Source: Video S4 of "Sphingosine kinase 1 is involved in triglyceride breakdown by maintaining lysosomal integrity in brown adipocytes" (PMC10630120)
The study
The authors ask what sphingosine kinase 1 (SphK1), an enzyme that makes sphingosine 1-phosphate, does in brown fat. They compare wild-type (Sphk1+/+) and knockout (Sphk1-/-) mice, and primary brown adipocytes differentiated in culture from their brown fat.

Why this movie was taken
It is one of a pair (S4 and S5) of live confocal recordings comparing the two genotypes. The caption gives no genotype; S4 is probably Sphk1+/+ and S5 Sphk1-/-, but this is unsure. Cells were transfected with LAMP1-mCherry (red, lysosome marker) and stained with BODIPY 493/503 (green, lipid droplets). Single panel, cells kept at 37°C. The printed clock runs from 0:00 to 5:00, probably minutes:seconds. The methods state 10 s between images, which does not fit about 91 frames in 5 min, so the true interval is uncertain. Scale bar 20 µm.

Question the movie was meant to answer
How do the LAMP1-positive structures behave over time in these brown adipocytes, and how does this compare with the other genotype?

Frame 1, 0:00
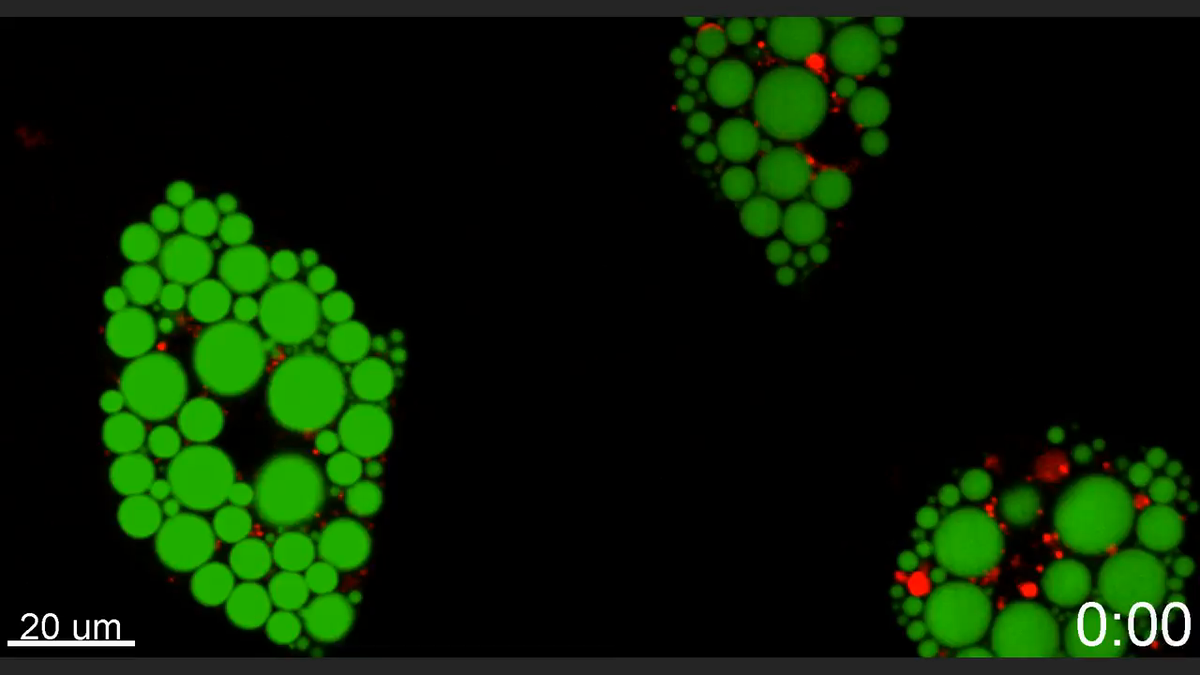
These are brown adipocytes, which store triglyceride in many lipid droplets and burn the released fatty acids in mitochondria to make heat. Lipases on the droplet surface do most of that release; lysosomes can add acid lipolysis of droplets delivered by autophagy, which cold exposure is reported to activate in brown fat (PMC9682542), and also clear worn-out organelles. LAMP1 sits in the limiting membrane of late endosomes and lysosomes, so LAMP1-mCherry reports where these organelles are, not whether they are acidic or degrading anything. SphK1 turns sphingosine, much of it released in lysosomes, into sphingosine 1-phosphate, so its loss could plausibly alter lysosome size, number or movement. The recording tests that behaviour in one genotype, probably wild type.

At the start, three cells are fat-laden and multilocular, with BODIPY-filled droplets from about a micrometre to roughly 12 µm across. The droplets leave only narrow cytoplasmic channels, where small LAMP1 puncta sit singly or in clusters, many beside droplets; closeness alone does not show contact or lipophagy. A droplet-free gap in the fully visible cell is probably the nucleus. The other two cells also carry larger LAMP1 bodies, about 2.5 to 5 µm wide, which may be enlarged lysosomes, tight clusters or products of overexpression; the brightest exceed the display range, hiding any inner structure. In the upper cell a bright LAMP1 crescent caps one droplet, either a flattened organelle pressed onto it or several side by side. Motion cannot be judged yet.

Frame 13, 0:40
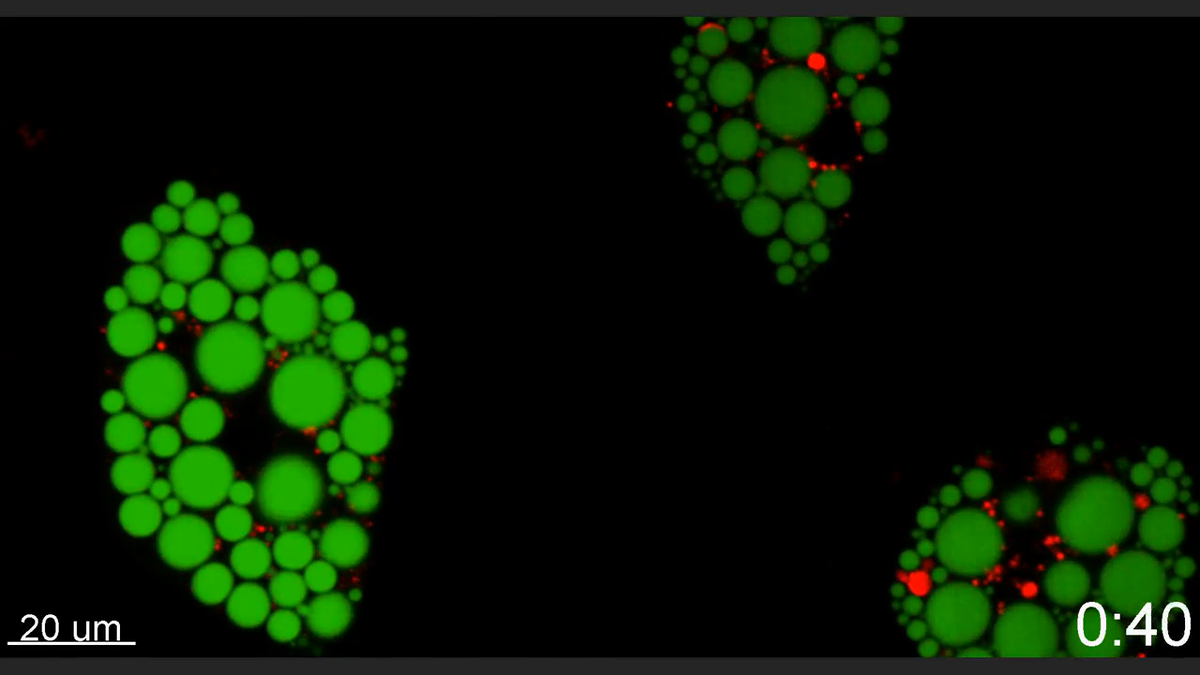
The small LAMP1 organelles are mobile but stay local. Over this interval they regroup by roughly one to a few micrometres within the cytoplasmic channels, while the large LAMP1 bodies and the droplets nearly hold their places. In the upper cell, puncta rearrange around the droplet-free gap, probably the nucleus; in the lower cell, the central clusters loosen and re-form. No long directed run is evident. Short motor-driven steps on microtubules, jostling in crowded cytoplasm and drift through the focal plane could all contribute, with packed droplets probably limiting travel. The large bodies may be stationary because of their size, tethering or wedging between droplets.

A bright LAMP1 punctum on the edge of the lower cell's dim, large body slides nearly 2 µm around its rim by 0:20, then dims and is gone by about 0:30. The curved path suggests it was held on the body's surface; it may then have left focus or merged, and the frames cannot tell which. BODIPY fades in the two partly visible cells with only a few per cent change in apparent droplet width, so this suggests bleaching rather than lipolysis; the fully visible cell is too bright for the display to show fading yet.

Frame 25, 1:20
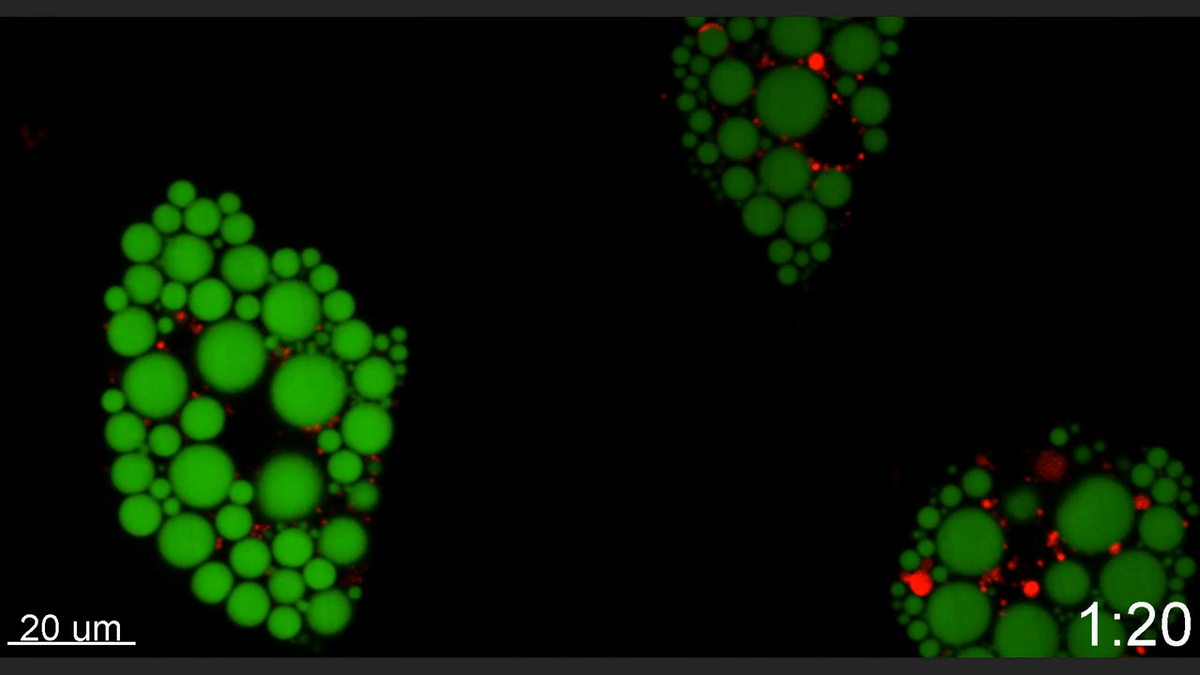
The LAMP1 organelles keep reshuffling locally, with no cell-wide shift toward or away from the nucleus. In the fully visible cell, a compact group beneath a large droplet beside the presumed nucleus spreads into a short row following the droplet edge; with a second group further along, the chain reaches about 6 µm by 1:00 and is still there at 1:20. Puncta may be spreading through the narrow cytoplasm there or entering focus, and lasting proximity does not establish tethering or lipophagy. Between two large droplets of the same cell, LAMP1 puncta sit around a small, weakly BODIPY-stained droplet less than 2 µm wide, forming an uneven ring. Lysosomes engaging a droplet could look like this, but so could puncta crowded into a narrow pocket.

In the lower cell, puncta between the large droplets change partners and spacing, while those bordering the upper cell's presumed nucleus re-space along its rim. The large LAMP1 bodies remain in place, strengthening the contrast between mobile small organelles and nearly stationary large ones. The dim large body looks grainy, so it could be a cluster rather than one swollen lysosome. Droplets keep their sizes and nearly their arrangement, though the lower end of the fully visible cell has begun to draw inward. BODIPY continues to dim, again favouring bleaching over measurable lipid loss.

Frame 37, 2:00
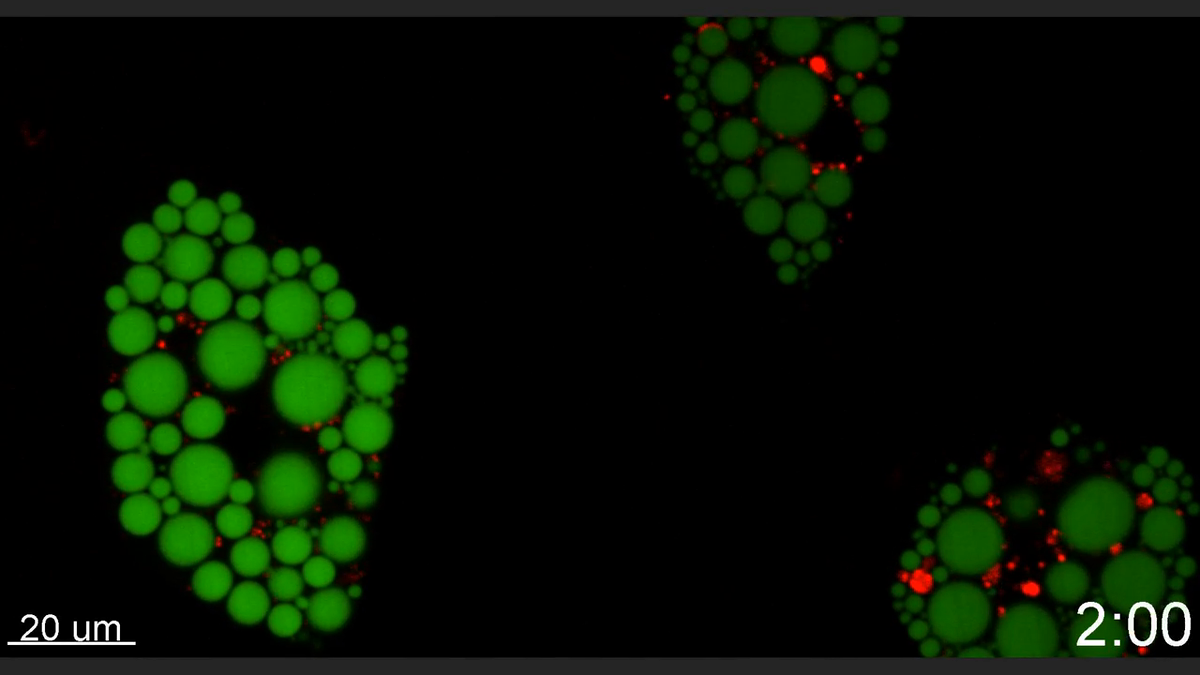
The small LAMP1 organelles continue their short-range shuffling, and the large LAMP1 bodies show more structure. In the lower cell, the bright body at the cell edge stays in place but looks like a knot of puncta by 2:00. Its signal was clipped on the display earlier and has now faded into range, so the knot was probably there from the start rather than newly formed. The dim body resolves into brighter patches at 2:00 after looking smoother; a cluster of late endosomes or lysosomes fits, although focus or image quality could also reveal the grain. The upper cell's large body changes from nearly round to elongated, about 1.3 times longer than wide, with fainter LAMP1 material trailing from one end; a neighbour may have docked, or the body may have deformed, so fusion or tubulation cannot be claimed.

Along the rim of that cell's presumed nucleus, puncta space out into a short row. In the fully visible cell, the LAMP1 group between two large droplets breaks into distinct puncta, still set around the small, weakly stained droplet, while the row beside the neighbouring droplet persists, suggesting confinement or tethering there. Large droplets keep their sizes as BODIPY dims, so there is still no visible sign of lipid consumption.

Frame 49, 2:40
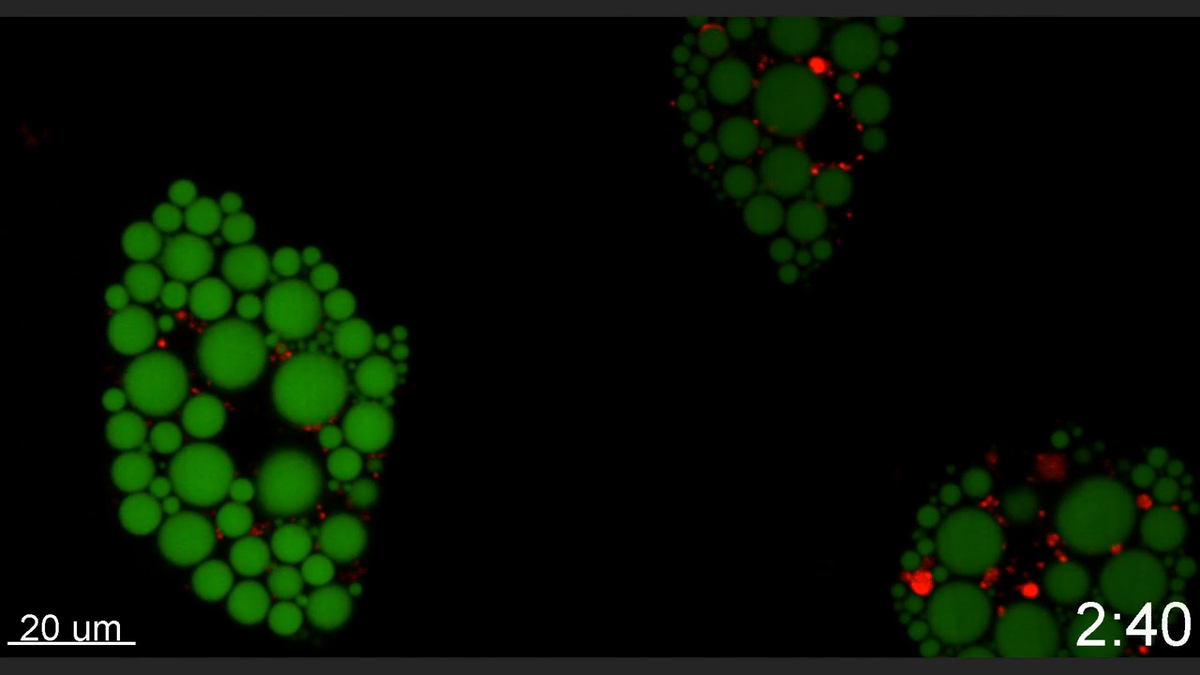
The small LAMP1 organelles keep trading neighbours over a micrometre or two, without a cell-wide shift or long directed run. In the fully visible cell, the row along the large droplet beside the presumed nucleus has now lasted well over a minute, though its signal weakens between 2:30 and 2:40. The puncta between the lower droplets, tightly grouped at first, become sparser and fainter, and a few spots brighten nearer the cell edge. Some may have moved through the channels between droplets; others probably left or entered the focal plane. The lasting row fits a pool held by tethering or tight packing, beside a freer one. LAMP1 also overlaps the small, weakly stained droplet between the two large ones, which shows it lying against or over that droplet, not that the droplet has been taken up.

The large bodies again stay put. The upper cell's remains elongated, about 1.3 times longer than wide, while the lower cell's dim body is smoother and less resolved, as focus or image quality could make it. Droplets in all three cells look several per cent narrower around 2:20 and partly recover by 2:40. A change shared by separate cells and reversed this quickly points to the focal plane shifting, so lipid loss remains undetected. In the fully visible cell the lower droplets have moved about 1 µm toward the cell's middle.

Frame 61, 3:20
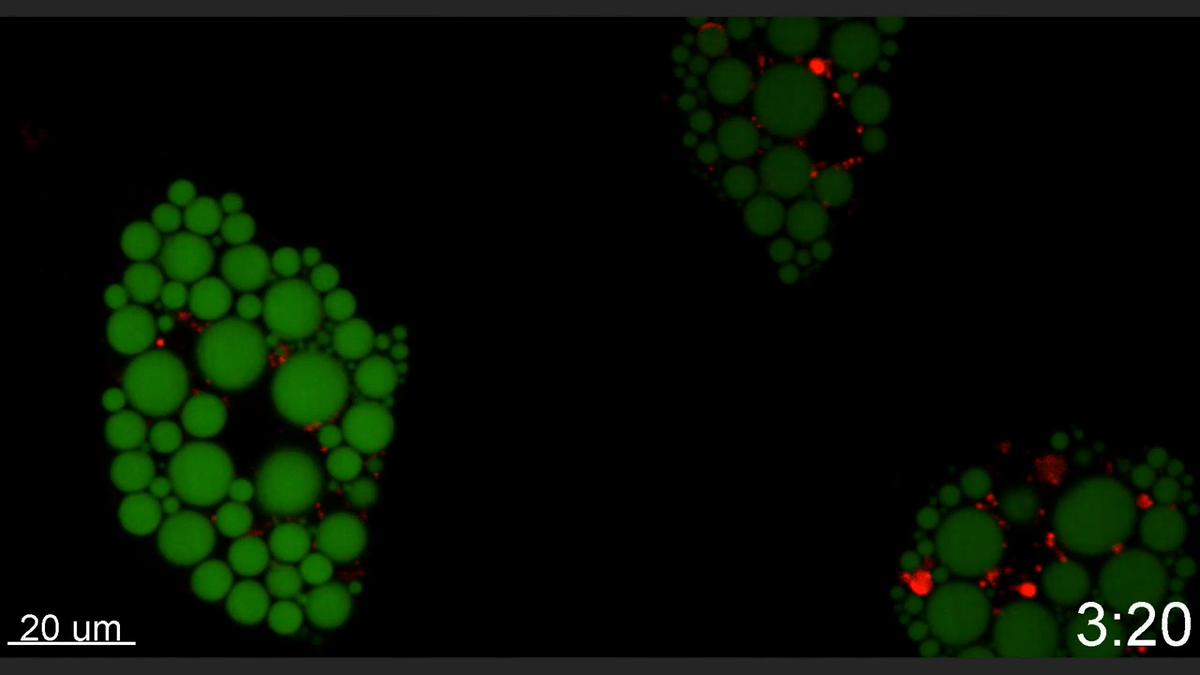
The small LAMP1 organelles remain mobile but confined, rearranging within the same cytoplasmic pockets. In the lower cell, separate puncta beside the large central droplet now form a short chain, and a faint spot near the cell margin has shifted outward by about 2 µm. The upper cell's row along the presumed nucleus persists with altered spacing. Short transport steps or passive jostling could produce these changes.

In the fully visible cell, the LAMP1 group between the two large droplets forms its clearest ring yet around the small, weakly stained droplet, whose centre now stands out free of LAMP1. The droplet has kept this company for minutes, so the association is lasting rather than a chance pass, and its BODIPY holds steady relative to a large neighbour. Direct lysosome–droplet contact is known in other cells, including hepatocytes (PMC11764314), but the ring could also be puncta packed into the space left around a droplet. The row beside the neighbouring large droplet persists but has thinned. The upper cell keeps a LAMP1 crescent along a droplet edge, dimmer than before.

The large bodies hold position, the upper cell's still elongated. The dim one looks grainy again, leaving a cluster plausible, though image sharpness may explain its alternating texture. BODIPY keeps fading, while apparent droplet widths return to nearly their starting values, against lipid loss.

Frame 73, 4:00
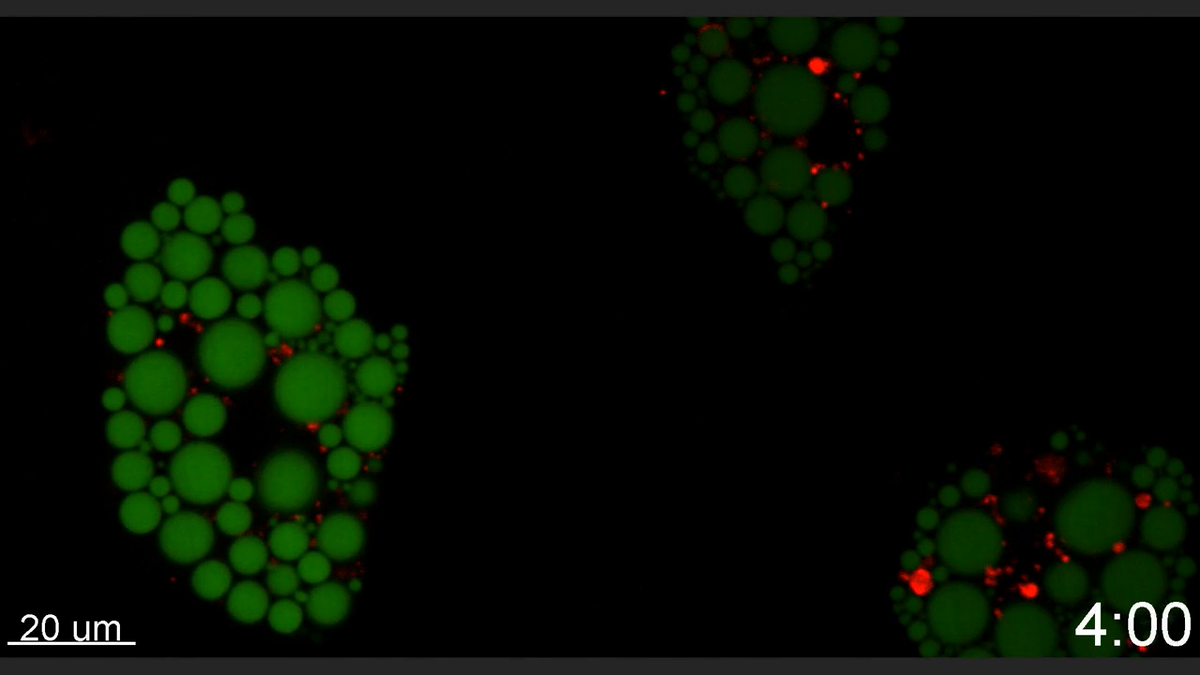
The small droplet that LAMP1 organelles had surrounded in the fully visible cell disappears. Its BODIPY begins to drop at about 3:26 and is indistinguishable from background by 4:00, while the small droplets just beside it stay as bright relative to a large neighbour. The surrounding puncta close over its place and pack into a compact cluster. Uptake or digestion by lysosomes would look like this, and so would lipase action or fusion with another droplet, but a droplet this small could also simply slip out of the focal plane. It is a candidate for lipophagy, not a demonstration.

Elsewhere the LAMP1 organelles keep reshuffling locally. Single puncta appear just outside the fully visible cell's droplets on two sides, probably in the thin cytoplasm beneath the plasma membrane; no path from the interior is visible, so they may have entered focus. The upper cell's outermost spot dips out of view around 3:30 and returns, as an organelle crossing the focal plane would. The row along the large droplet shortens to a spot about 2 µm long by 3:50 but keeps its place, again fitting a tethered or wedged pool.

In the upper cell, puncta spread further around the presumed nucleus, the large body becomes rounder, and the droplet-edge crescent fades and thins. The lower cell's large bodies stay in place, with the dim one fading faster than its neighbours. Larger droplets hold their sizes as BODIPY fades.

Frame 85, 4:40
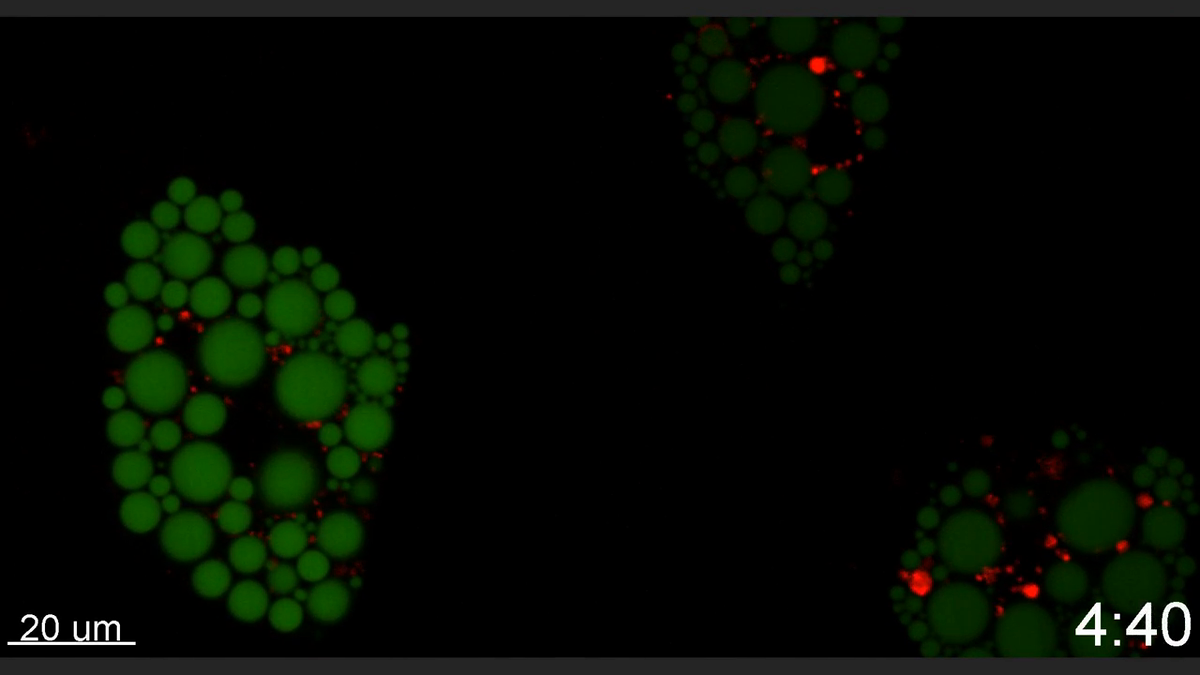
The small LAMP1 organelles keep moving by short steps within their pockets, with no net shift toward the nucleus or the cell edge. In the upper cell, puncta along the presumed nucleus line up into a fuller chain while one just below is lost. The lower cell's central group spreads into a looser string beside its bright, stationary body, and a faint marginal spot shifts about 2 µm outward. Short motor-driven steps, jostling and focus changes all remain possible.

The peripheral organelles show no common outward movement: the fully visible cell loses one of its two outer puncta but keeps the other, and the upper cell's outermost spot moves about 1 µm inward. In the fully visible cell, more puncta appear between the lower droplets, so that pool's earlier thinning was not a lasting loss. The spot left from the row stays on the same large droplet's edge, still fitting tethering or wedging. The compact cluster that closed over the small droplet's place opens out again, with no BODIPY-stained droplet reappearing inside it.

The bright large bodies hold, while the lower cell's dim one fades and shrinks faster than they do, as a cluster dispersing or a body leaving focus would. Larger droplets show no lipid loss beyond slight, shared narrowing that focus can explain.

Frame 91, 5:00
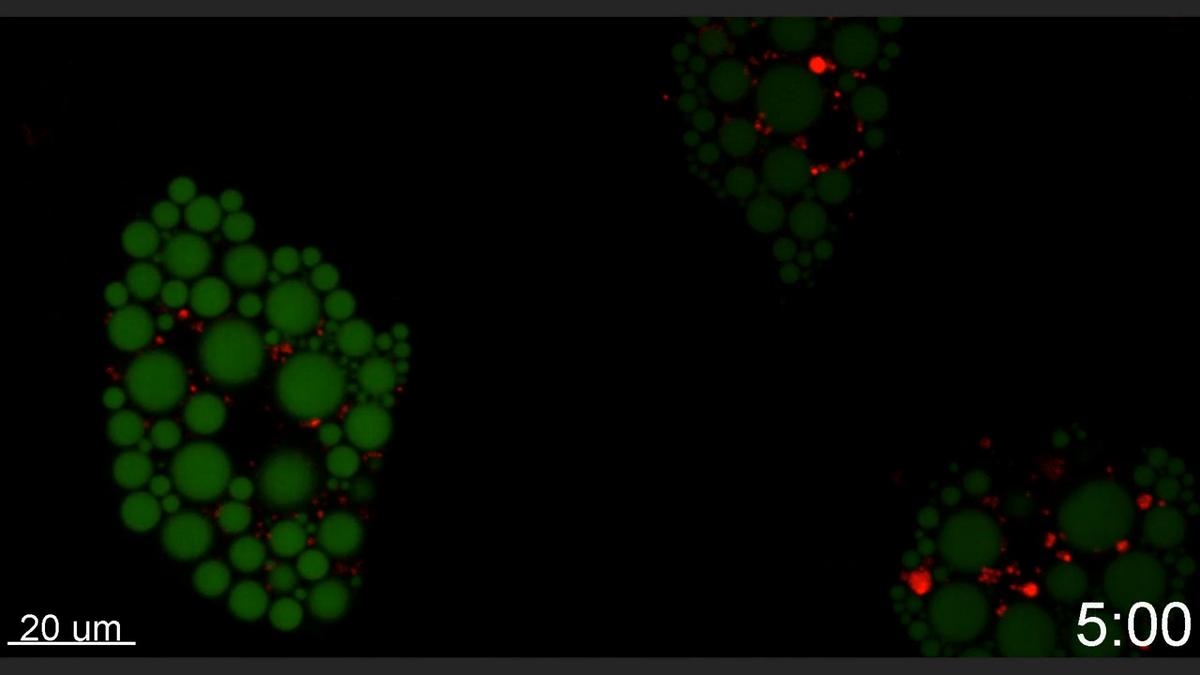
The small LAMP1 organelles end the recording as they began, mobile but confined to pockets between droplets. In the fully visible cell, the spot that remains of the long-lasting row brightens from about 4:40 to 5:00, with a faint tail, and stays on the same droplet edge, so its members can shift while the pool remains held or wedged there. A group at the opposite cell margin brightens, and a faint punctum joins it nearby; entry into focus is as likely as transport. In the upper cell, puncta gather beside the large central droplet, while the chain along the presumed nucleus keeps its place with altered spacing.

The bright large bodies stay put, the dim one is nearly lost, and the upper cell's crescent is thin and patchy. Droplets in all three cells look narrower again, up to a tenth or so, which fits another shared focus shift better than lipolysis. Typical tracked organelles moved about 0.3 µm in 10 s but only about 1 µm in two minutes, a slower spread than free diffusion would give, as confinement predicts. Over five minutes, the cells show local rearrangement without clear net redistribution; one small LAMP1-ringed droplet vanished, but lipophagy is not proven. Whether SphK1 affects this behaviour needs the paired genotype, with tracking matched for droplet crowding and LAMP1 expression.

